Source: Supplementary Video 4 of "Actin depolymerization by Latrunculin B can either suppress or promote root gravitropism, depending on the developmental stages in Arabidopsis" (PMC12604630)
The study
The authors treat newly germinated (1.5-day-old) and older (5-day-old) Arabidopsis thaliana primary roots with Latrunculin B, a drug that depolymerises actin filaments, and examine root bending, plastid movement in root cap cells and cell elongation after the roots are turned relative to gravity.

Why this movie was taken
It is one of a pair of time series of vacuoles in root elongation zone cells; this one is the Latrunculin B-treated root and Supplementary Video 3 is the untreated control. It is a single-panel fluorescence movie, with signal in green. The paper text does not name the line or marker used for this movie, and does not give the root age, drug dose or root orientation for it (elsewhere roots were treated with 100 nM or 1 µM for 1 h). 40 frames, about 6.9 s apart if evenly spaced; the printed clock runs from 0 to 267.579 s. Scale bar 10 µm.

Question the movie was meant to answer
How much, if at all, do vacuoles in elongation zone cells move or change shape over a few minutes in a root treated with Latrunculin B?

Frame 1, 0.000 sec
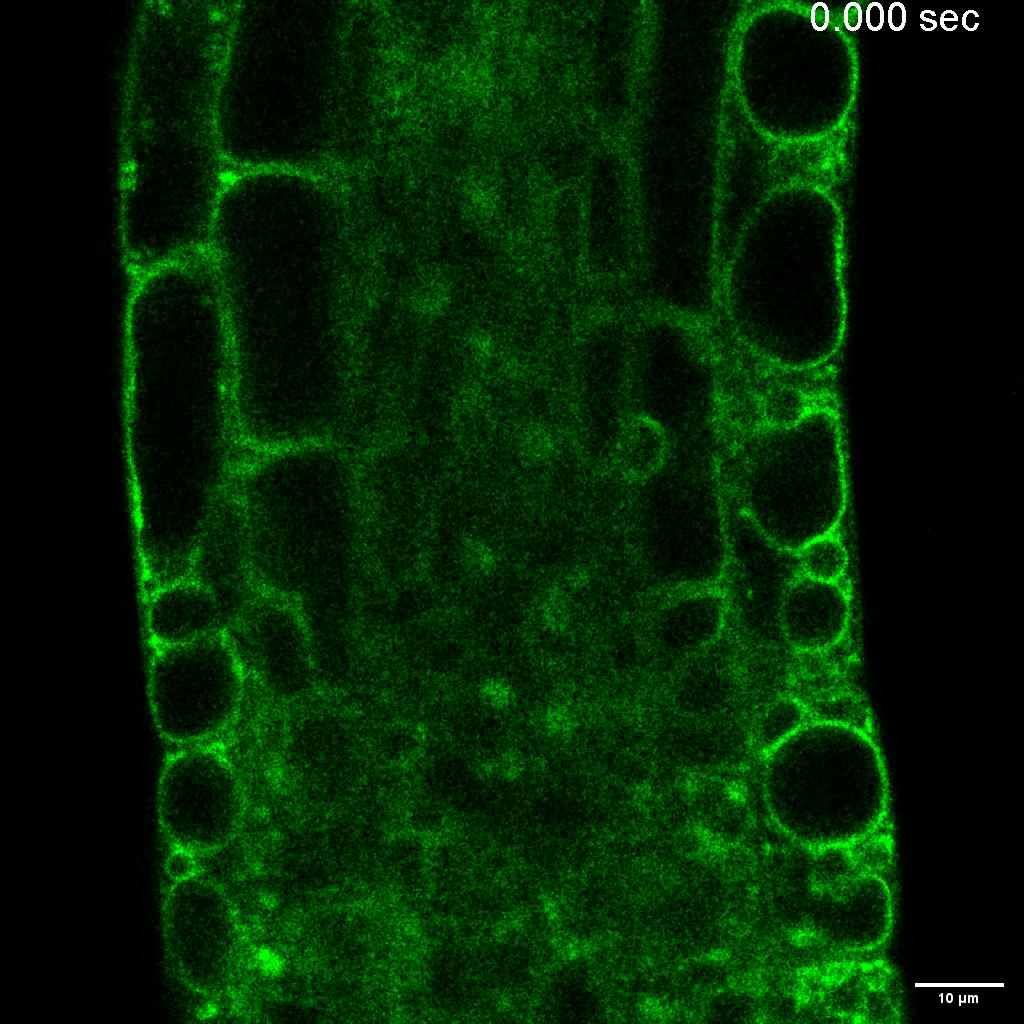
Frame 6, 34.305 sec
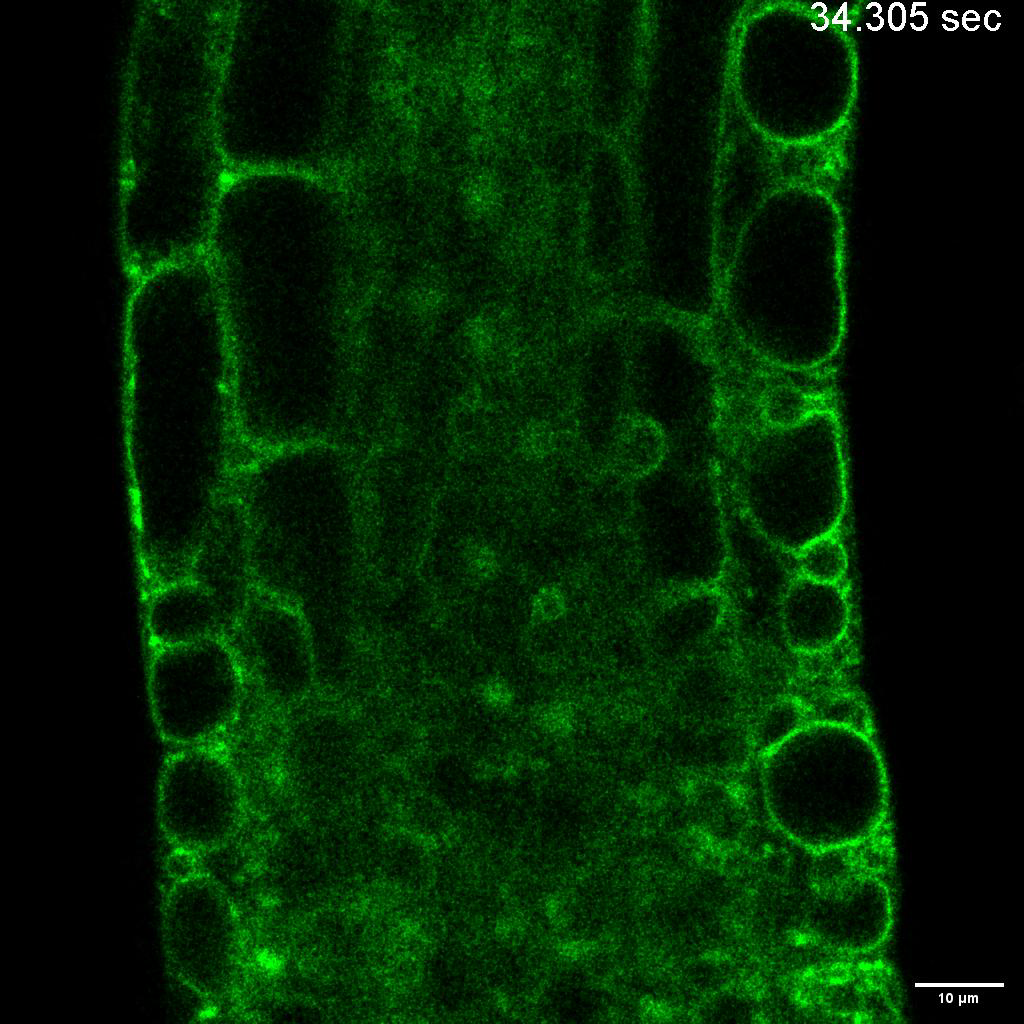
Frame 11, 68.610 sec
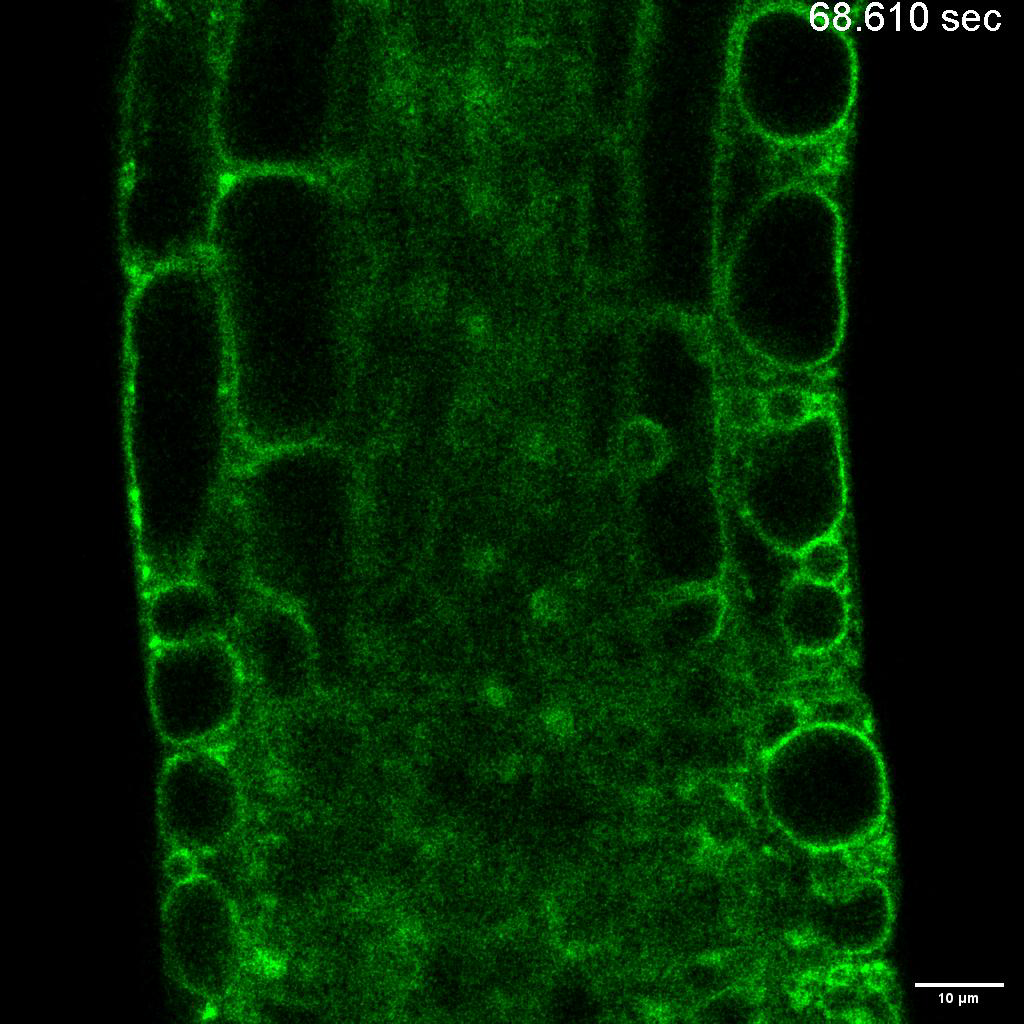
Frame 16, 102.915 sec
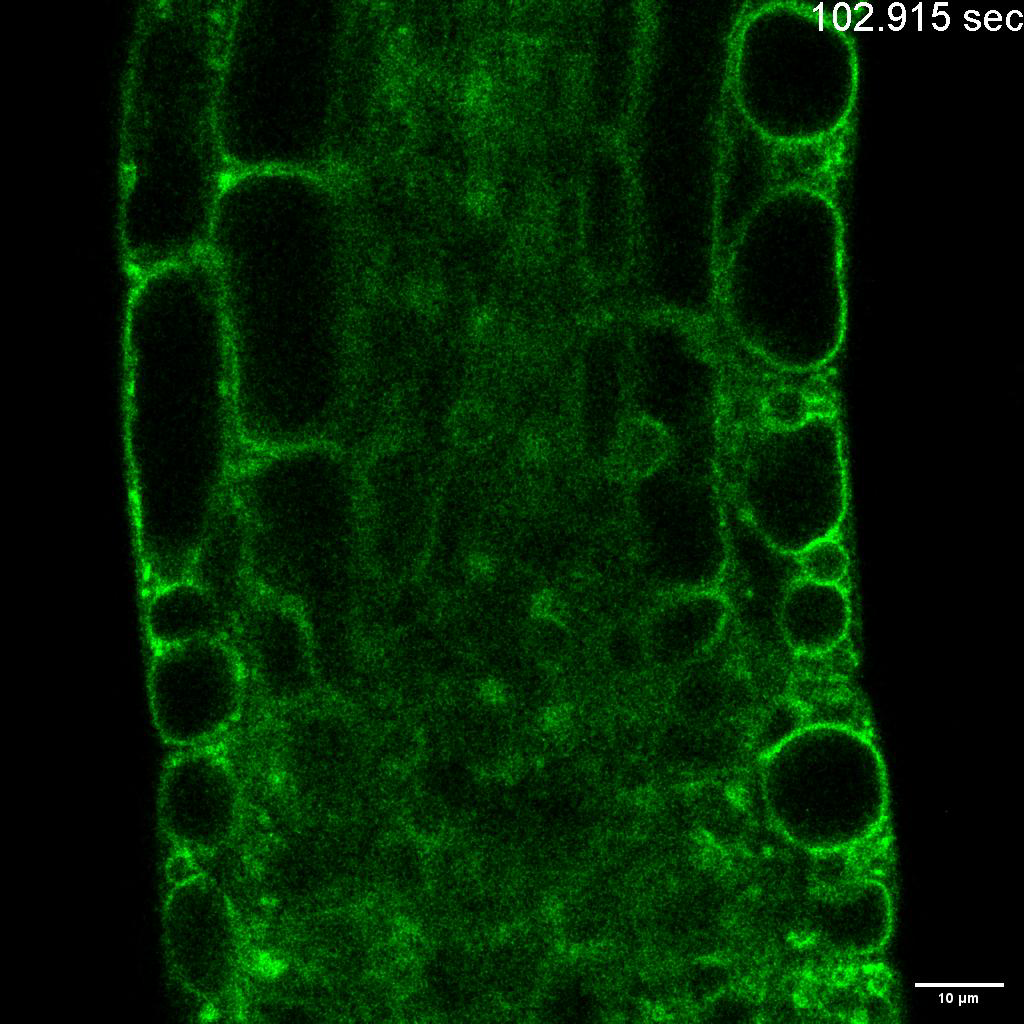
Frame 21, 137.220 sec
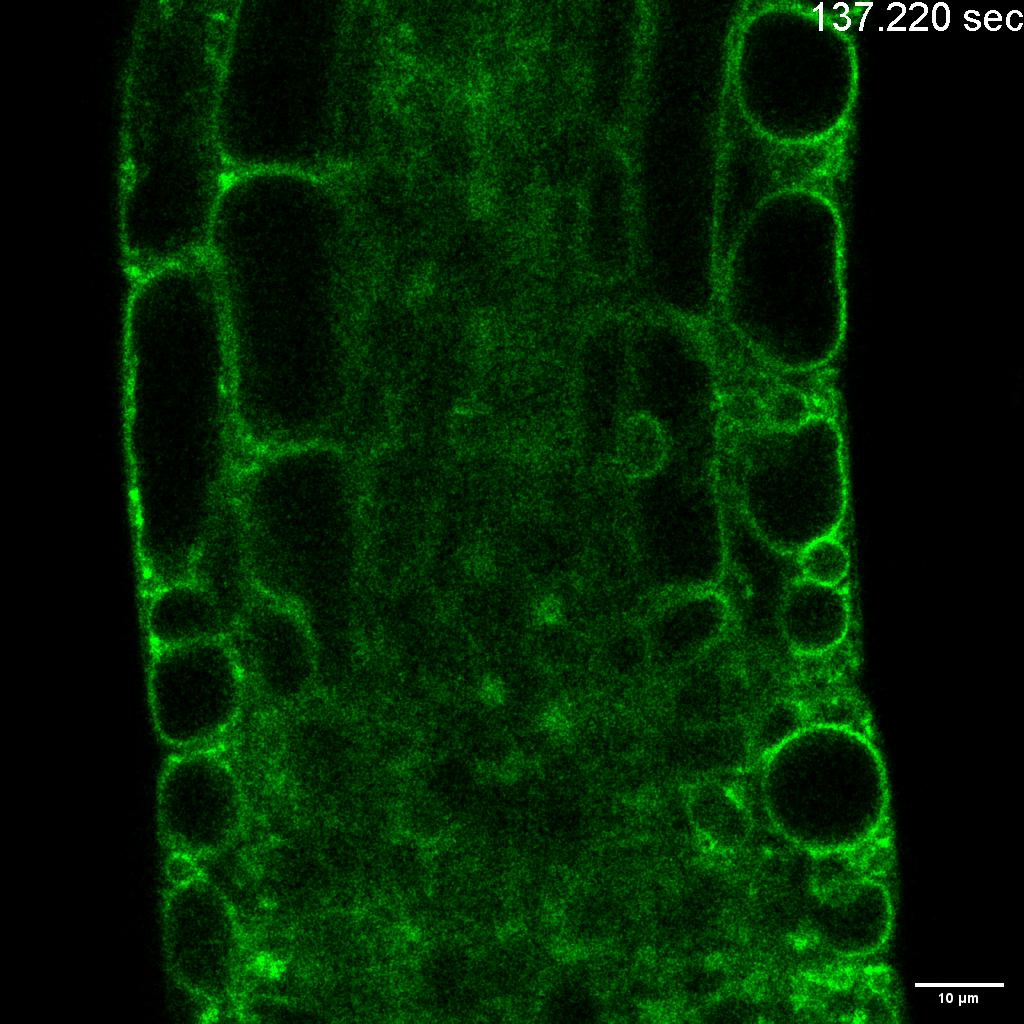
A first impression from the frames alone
The treated tissue seems to keep stretching axially while cell interiors are quiet. Seen in frames: wall-bound and vacuolar landmarks move tipward progressively, by about 0.7-0.9 µm near the probable tip and 0.1-0.2 µm at the far end (measured in the notes), while vacuoles keep their neighbours. Inference: a displacement gradient on both flanks fits continuing elongation, about 9% per hour, with little visible intracellular transport. This would separate turgor-driven wall expansion from actin-driven vacuole movement. Slow bending, tilt or relaxation after mounting could also give a gradient, and the drug's effect on actin is not reported in this movie.

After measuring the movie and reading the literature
Drug-treated root still lengthens while contents stay quiet
In one root treated with an actin-destroying drug, 11 of 11 tracked landmarks slid tipward over four and a half minutes, a lengthwise stretch of about 0.7-0.9% without widening, which most likely is the slowed growth that the source paper already reports.

What cannot be tested comes first. There is one root, filmed for 267 s, with no z-stack, wall marker, actin reporter or zone-matched control. Whether the stretch lasts, and what drives it, is therefore unknown.

A growing root lengthens because its cells stretch along the axis while their width stays fixed. That pattern is seen here. All 11 of 11 landmarks slid toward the presumed tip, by 0.06 to 0.90 µm, giving a stretch of 0.91 ± 0.12% over the movie, similar on the left (n=7) and right (n=4) flanks. A separate whole-field fit gives 0.73% by 240 s with almost no cross-axis change, a slope of 10.1% per hour, and constant root width at 11 of 11 levels. The fit returns imposed stretches correctly. The first reader's numbers hold.

The cell contents are quiet but not still. Vacuole heights changed by -0.93 to +1.06 µm, and only 4 of 12 vacuoles kept their width within 0.03 µm. Averaged over 12, vacuole height shows no significant stretch. Image correlation after removing the stretch is 0.979 at 240 s, against 0.911 in the untreated movie, but that movie shows longer, fully vacuolated cells.

Continued growth is the best explanation, at about 70%. Its size fits published untreated roots (8.6 to 26% per hour) and the paper's treated roots. Tilt remains possible at about 15%: eight vacuoles changed width, although the mean change is near zero and several of those fits are poor. Relaxation after mounting, about 11%, is not excluded, since the rate fell slightly. The stretch may be stronger tipward, but half-image fits, bands and landmarks do not agree well enough to claim it.

The other movies do not help. Streaming moves the control's wall-associated signal by up to 1 µm in both directions, and the cap movies show another zone.

The wider claim, turgor-driven expansion separated from actin-driven vacuole movement, is inference. No turgor or actin is measured here, and the paper describes only moderate depolymerisation at 100 nM.

The biology is already in the source paper, the nearest known result. Treated roots keep 60-67% of control growth, treated epidermal cells lengthen, and vacuole movement is suppressed. Figure 2 does not bear on it. Others also find root growth reduced at 1 µM but not abolished, and rounder vacuoles. Only a minutes-scale strain figure for one root is new.

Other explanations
(a) Tilt or out-of-plane rotation, about 15%. For: it gives axial-only stretch, and 8 of 12 vacuoles changed width by 0.19-0.80 µm, which focus change could cause. Against: 4 of 12 (R1, R3, R5, R6) kept width within 0.03 µm, mean width change is 0.04 ± 0.12 µm, root width is constant, and a 0.8% stretch from a 10° tilt needs about 2.6°, or about 5 µm of depth change (arithmetic). Several of the vacuoles that changed have poor edge fits.

(b) Relaxation or creep after mounting, about 11%. For: slight slowing. Against: the rate is nearly steady and the root does not widen. 4.5 min cannot exclude it.

(c) Bending, about 3%. Left and right stretch alike, 0.93 ± 0.19 and 0.80 ± 0.08%, with little sideways movement.

(d) Stage drift or scan change, about 1%. Rigid drift gives no gradient; a changing scan gain has no support.

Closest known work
PMC12604630, the source paper (opened), is the nearest: same drug, organ and zone, with continued slower growth and quiet vacuoles both reported. What is left as new is only a minutes-scale strain value for one root.
PMC12551455 (opened, passages): Arabidopsis root growth unaffected at 0.1 µM and reduced at 1 µM Latrunculin B; no cell-level strain.
PMC8716943 (opened, passages): review; Latrunculin B inhibits growth and cell elongation and gives round, smaller main vacuoles in late meristem cells (citing Scheuring et al. 2016, not opened).
PMC10671601 (opened, passages): strain profile of untreated roots; similar magnitude, no drug.
PMC7227418 (opened, passages): review of vacuole and actin in cell growth; no matching movie.
PMC4302519 (opened, passages): nothing bearing on this.
PMC7010715 (abstract opening only): Latrunculin B-treated maize roots show enhanced downward growth.

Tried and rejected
Concentration of strain in the tipward half, first given as a correction, was retested and withdrawn as a firm claim: band errors are too large and landmarks overlap, although a uniform synthetic stretch is recovered correctly in all halves and bands (0.68-0.75% for 0.73% imposed), so the method itself is not biased. Flank windows holding only vacuole edges gave false peaks of 5-6 px. Growth in the control could not be measured. Half-image fits in the cap movies are unreliable; one failed outright (correlation 0.31). Constant vacuole width as proof against tilt holds for only 4 of 12 vacuoles. Drug dose, age, marker and actin state of this root are unknown.

